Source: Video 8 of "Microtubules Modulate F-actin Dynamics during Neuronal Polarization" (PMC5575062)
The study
The authors use live imaging of cultured rodent neurons to ask whether and how microtubules and filamentous actin (F-actin) influence each other before and during axon formation. One protein they test is Drebrin, which binds F-actin and also the microtubule plus-end protein EB3.

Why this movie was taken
It is part of a Drebrin knockdown experiment. A rat hippocampal neuron was co-transfected before plating with siRNA against Drebrin and with Lifeact-GFP, which labels F-actin, and was filmed about 24 h after plating at stage 2 (neurites present, no axon yet). Single panel, one cell, Lifeact-GFP only, shown in inverted grey (darker means more signal). The label in the first frame reads "Lifeact-GFP, Drebrin siRNA". Control siRNA cells are not in this file. Epifluorescence, 60x objective, one image about every 2 s for 5 min (151 frames). No scale bar or clock is visible in the frames supplied.

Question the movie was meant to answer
What do the neurites and their tips look like, and how does F-actin behave in them over 5 min, in a neuron given Drebrin siRNA?

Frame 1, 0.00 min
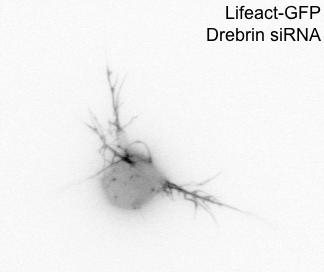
This young hippocampal neuron is at the stage before polarity, when several short neurites extend from a round soma and none has yet become the axon. In such neurites, microtubules normally fill the shaft, while F-actin builds the growth cone at the tip: parallel bundles form filopodia, and a branched meshwork between them forms lamellipodia. Actin polymerises at the leading edge and flows rearward, so protrusions extend or retract depending on the balance. Drebrin binds F-actin and the plus-end protein EB3, so it could help guide microtubules into filopodia; the siRNA tests what neurites do with less of it.

Here the neuron has a few slender processes, and Lifeact-GFP marks F-actin as thin bundles along them, with many filopodia-like spikes branching from the sides. The neurite tips taper to points, with no obvious fan-shaped growth cone, so bundled actin seems to dominate over lamellipodial meshwork. F-actin is densest where neurites leave the soma, and one bundle arches in a loop beside it. The soma's even signal is probably mostly unbound Lifeact and out-of-focus cortex, with a few actin-rich puncta. Without a control cell, or a readout of Drebrin level, this spiky form cannot yet be attributed to the knockdown.

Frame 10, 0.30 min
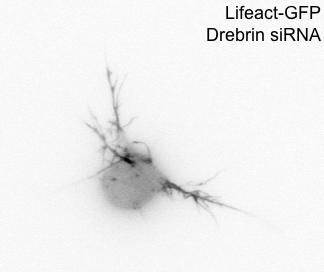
The neuron is remodelling F-actin in its side protrusions while the neurites keep essentially the same length and layout, so over 18 s turnover is local and does not yet add up to outgrowth or retraction. On the neurite extending away from the soma's opposite side, a filopodium hanging from the shaft shortens or folds back, and Lifeact signal thickens where it meets the shaft. Retraction would fit rearward flow outpacing tip polymerisation, but a sideways swing out of focus could look similar.

The loop beside the soma keeps both ends attached while its smooth arch flattens and becomes kinked. It is probably a flexible filopodial bundle, or the actin-rich edge of a thin membrane fold, buckling as tension or length changes. The dense actin at the adjacent neurite base persists, which suggests a steadier structure, although its filaments could still be exchanging subunits. No tip spreads into a lamellipodium.

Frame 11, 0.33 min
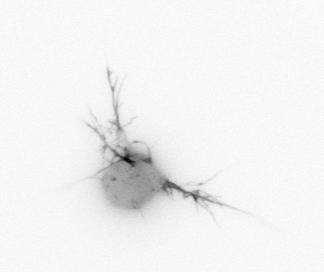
The neuron's neurites, dense basal actin and side filopodia are unchanged over these 2 s, as expected for an interval too short for measurable outgrowth. The loop beside the soma keeps its flat top and its denser actin cap, with both ends still attached. Any smoothing of its kink is no larger than the jitter between other neighbouring frames, so this step cannot show the arch springing back, and whether the loop is an elastic bundle or a membrane edge stays open.

The Lifeact patch where the hanging filopodium meets the opposite neurite's shaft also persists. A lifetime of more than one or two frames makes it a real local accumulation of F-actin, from bundles folded together or newly assembled. The neurite tips remain narrow, with no lamellipodium.

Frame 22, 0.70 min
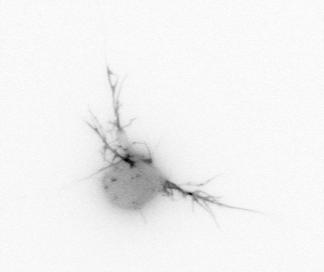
The neuron keeps rearranging F-actin along its neurites without lengthening them clearly. On the neurite across the soma, the broad Lifeact patch where side filopodia meet the shaft condenses over about 20 s into a compact focus slightly closer to the soma, while the filopodia just beyond it look more splayed. This extends the thickening noted at 0.30 min. Filopodial bundles may be converging or drawing actin into their base, perhaps with myosin II contraction, but new assembly or overlapping bundles could also concentrate signal there.

The thin distal process of the same neurite swings to a new angle and largely stays there, which suggests a flexible, weakly attached bundle. Its faint end is harder to trace, so retraction is uncertain. The loop stays anchored but becomes more angular, supporting repeated bending. Soma puncta sharpen, possibly as cortical actin patches or through a focus change. No lamellipodium spreads at any tip.

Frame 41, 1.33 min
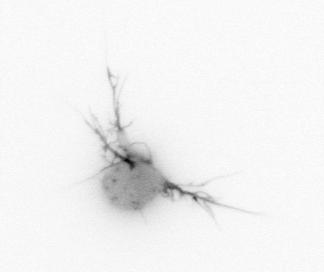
The neuron now slides F-actin rearward along its longer loop-side neurite while the shafts hold their length. Near that neurite's tip, a thin bridge joins the main bundle to a neighbouring side filopodium, and from about 0.9 min its dense junction creeps toward the soma at roughly a tenth of a soma diameter per minute. Rearward actin flow carrying the junction, or two bundles zipping together, would both do this.

On the neurite across the soma, the kinked side branch gains about a quarter of a soma diameter within some 6 s near 1.0 min, then straightens without reaching farther. That is too abrupt for tip polymerisation, so an existing distal segment probably swung into focus. A faint thin process also appears beyond the shorter loop-side neurite, on its far flank.

The compact Lifeact focus on the opposite neurite disperses within about 20 s, and another appears slightly farther out beside the shaft. This argues against a stable actin store and fits local bundle convergence or brief assembly. The loop stays flat-topped and anchored, and no tip forms a lamellipodium.

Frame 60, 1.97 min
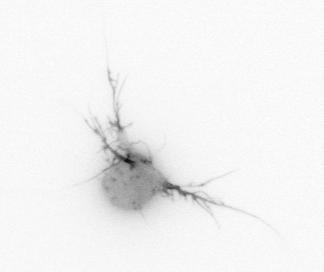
The neuron now shows more of its longest thin process, at the end of the neurite across the soma, while the shafts stay in place. From about 1.67 min its traceable end moves outward and curves, gaining roughly half a soma diameter by about 2.0 min. Part of this only regains ground, because its faint end already reached about halfway to that length near 0.4 min before it swung. Bending back into focus therefore explains much of the gain, and tip polymerisation at most the rest. Lifeact alone cannot show whether microtubules have followed.

The side branch of the same neurite has straightened and now ends slightly closer in, as expected if rearward flow begins to outpace tip assembly. On the longer loop-side neurite the bridge junction keeps creeping toward the soma, while a hair-thin filopodium beyond the tip can be traced about twice as far as at the start. Actin thus moves rearward beneath a filopodium that is growing or coming into focus.

A faint curved process reappears just beyond the loop, where one was visible at about 0.6-0.9 min. The loop becomes wavy but stays anchored, and no tip spreads into a lamellipodium.

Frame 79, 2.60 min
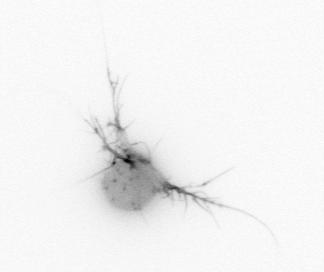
The neuron now concentrates F-actin in a new spot at the soma margin, at the base of the thin process beside the loop-side neurites. Several short spikes there become indistinct by about 2.27 min, then a compact Lifeact focus appears and strengthens through 2.60 min. Its build-up over successive moments suggests local assembly or bundles gathering as the spikes collapse. An endocytic or adhesion-related patch is also possible; Lifeact cannot tell these apart.

On the neurite across the soma, the thick proximal actin thins while short spikes beneath it separate, and one lengthens clearly by 2.60 min. Filopodial polymerisation probably drives this, perhaps using locally released actin. The longest process stops gaining reach after about 2.07 min and curves more, so its earlier advance was not sustained outgrowth. The curved process beyond the loop straightens and persists, supporting a real, flexible filopodium. Shafts hold position, and no tip spreads into a lamellipodium.

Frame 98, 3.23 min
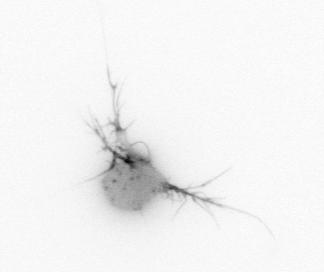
The neuron turns the compact F-actin focus at its soma margin into an elongated, curved band. From about 2.80 min, Lifeact signal spreads from the focus toward the loop-side neurite base, and by 3.23 min it forms a continuous arc running into the thin process. This makes a lone endocytic patch less likely. Bundles probably align or assemble between the two processes, perhaps under myosin tension, although a cortical fold coming into focus could look similar.

On the longer loop-side neurite, the sliding bridge reaches the next branch point by about 3.0 min and merges with it, leaving a small fork. Its nearly straight course since about 0.9 min fits steady rearward flow or zippering. It would be about 1.3 µm/min for a 12 µm soma, slower than the 4.5 µm/min measured in growth cones on polylysine [PMC10875621]. Beyond it, the hair-thin tip filopodium is now traceable over a full soma diameter, to the edge of the view.

The spike beneath the neurite across the soma pivots back toward the soma from about 2.8 min, the longest process loses some reach, and its side branch continues to shorten. The loop rounds into a smooth arch, the process beyond it fades by about 2.93 min, and no tip spreads into a lamellipodium.

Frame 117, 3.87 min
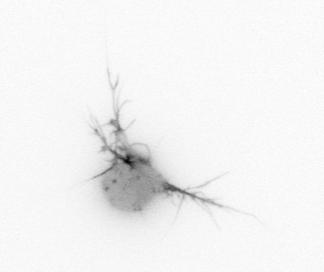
The neuron now drives F-actin from its soma margin outward along the thin process there. The curved band thins from about 3.33 min while the front of a dense Lifeact streak advances steadily, at roughly 0.4 soma diameters per minute. Total signal there first rises and then holds, so the band does not merely shift: actin assembles or is delivered, unless more of the process enters focus. Actin waves in young hippocampal neurons move at 2-3 µm/min, and the tip retracts as they approach [PMC5741660]. This front would be nearer 4.6 µm/min for a 12 µm soma and builds no growth-cone-like swelling, but the faint end of its process has drawn in by about a fifth of a soma diameter since 2 min. A sliding, contracting bundle remains possible.

Across the soma, the longest process straightens and loses some reach. The spike beneath that neurite folds, swings away and becomes a long filopodium by 3.87 min, while the side branch above it keeps shortening, so neighbours again behave independently. On the longer loop-side neurite, the branch point left by the merged bridge opens into a distinct fork by about 3.53 min, and another spike lengthens. The shafts hold position, and no tip spreads into a lamellipodium.

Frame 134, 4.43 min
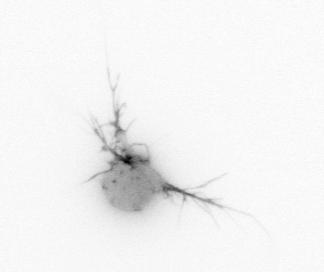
The neuron now moves F-actin outward along two processes without extending either shaft. On its longer loop-side neurite, a compact Lifeact focus beside the shaft opens by 3.97 min into a small triangular patch among side spikes. By 4.23 min the patch has thinned, while the dense part of the shaft has advanced toward the tip and a nearby spike has shortened into a hook. Local assembly, or spikes folding onto the shaft, could explain this; a brief membrane web between the spikes is possible, but no growth cone spreads.

The streak in the soma-margin process advances until about 4.2 min and then stalls, bends and fades, losing over a third of its extra signal, so it builds no lasting enlargement.

Across the soma, the longest process regains reach while curving, so the earlier shortening was reversible. The long filopodium beneath it swings and looks shorter within seconds, by retraction or because its tip leaves focus. The side branch above continues its slow, steady shortening, which fits rearward flow exceeding tip assembly. The loop becomes squarer, still anchored at both ends.

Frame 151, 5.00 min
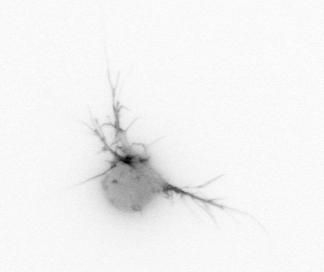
The neuron ends the movie still exchanging filopodia while its shafts hold position. The soma-margin process lengthens again between about 4.4 and 4.9 min as the dense streak within it fades, recovering most of the reach it had lost. Meanwhile a new Lifeact focus gathers at its base from about 4.7 min, close to where the first arose, so this site may assemble actin repeatedly. The dense segment of the longer loop-side neurite also edges farther toward the tip.

Across the soma, the long filopodium first regains reach, lasts until 4.63 min and is only a stub by 4.73 min. That is too fast for rearward flow, so detachment and folding, or leaving focus, fits better. The side branch has lost about 40% of its length since about 1.5 min, the longest process again loses some reach, and a hair-thin filopodium becomes clear beside its base. A thin process beside the loop also becomes clear and persists.

On the soma's far margin, a cluster of actin puncta again has a paler centre, as at about 2.3-2.6 min, so it is no new structure.

Over 5 min, F-actin stays in restless bundles without sustained outgrowth or a lamellipodial tip. Linking this to Drebrin loss needs matched control cells.

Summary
A stage 2 neuron explores with F-actin while microtubules, unlabelled here, normally support its neurite shafts. Filopodia gain length when tip polymerisation outpaces rearward flow, and lose it when the balance reverses or adhesion fails. Over 5 min this neuron holds its shafts in place, but F-actin moves both ways along them.

Rearward movement is the steadiest. On the longer loop-side neurite, a bridge between two bundles slides toward the soma from about 0.9 min and merges with the next branch point by about 3.0 min. Across the soma, a side branch loses about 40% of its length between 1.5 and 5.0 min. Outward movement comes as a pulse: at the soma margin, a focus (2.27–2.60 min) becomes a curved band (3.23 min), then a streak whose front advances along a thin process until about 4.2 min and fades. That process draws in while the streak advances and lengthens again afterwards. Other filopodia swing, appear and vanish; one beneath the neurite across the soma is long by 3.87 min and a stub by 4.73 min. No neurite shows the lasting advance expected of an emerging axon.

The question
The movie partly answers it. It describes this cell well: neurites are slender, with many side filopodia, and their tips taper to points, forks or hair-thin filopodia without a fan-shaped growth cone (0.00, 1.97, 3.87 and 5.00 min). F-actin lies mainly in bundles, with dense accumulations at neurite bases, and small foci form and disperse within tens of seconds. Weak, thin lamellipodia could escape epifluorescence, and focus changes blur the length of faint tips, including the longest process (1.67–1.97 min) and the filopodium beyond the loop-side tip.

The movie cannot show that Drebrin loss causes these features: there is one cell, no matched control siRNA cell and no readout of knockdown. In the same paper's other movies, stage 2 neurons with control mCherry-EB3, or before taxol, carry broad, actin-rich growth cones on at least some neurites, which this cell lacks. Those cells also express tagged EB3, and some of their minor neurites taper too, so the contrast is suggestive only. In prostate cancer cells, Drebrin siRNA abolishes the bias toward longer filopodia facing a chemokine gradient [PMC5537610], but this movie cannot test such a role or show microtubules.

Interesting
1. The soma-margin F-actin travels outward as a front at about 0.4 soma diameters per minute, its signal grows on the way, and a new focus forms at the same base near the end (2.80–4.20 and 4.70–5.00 min). If the soma is 12 µm wide this is about 4.6 µm/min, faster than the 2–3 µm/min of known actin waves, although the process draws in as neurites do when a wave approaches [PMC5741660]. I am confident of the moving front, unsure of the mechanism. Photoactivatable actin would separate transport from local assembly, and blebbistatin would test myosin II.

2. The bridge near the loop-side tip slides rearward at a nearly constant tenth of a soma diameter per minute (0.90–3.00 min), while a hair-thin filopodium persists beyond it. This could be retrograde flow or two bundles zipping together. I am confident of the motion, moderately of its link to flow. Actin speckle imaging would tell them apart, and the same measurement in control siRNA cells would show whether Drebrin changes it.

3. The loop beside the soma stays anchored at both ends while its arch flattens, ripples and rounds (0.70, 1.97, 3.23, 4.43 min). It may be a bent filopodium or a membrane-fold edge that reports local tension. I am confident about the bending but not its identity. A membrane marker with volumetric imaging would identify it, and laser cutting would test tension.

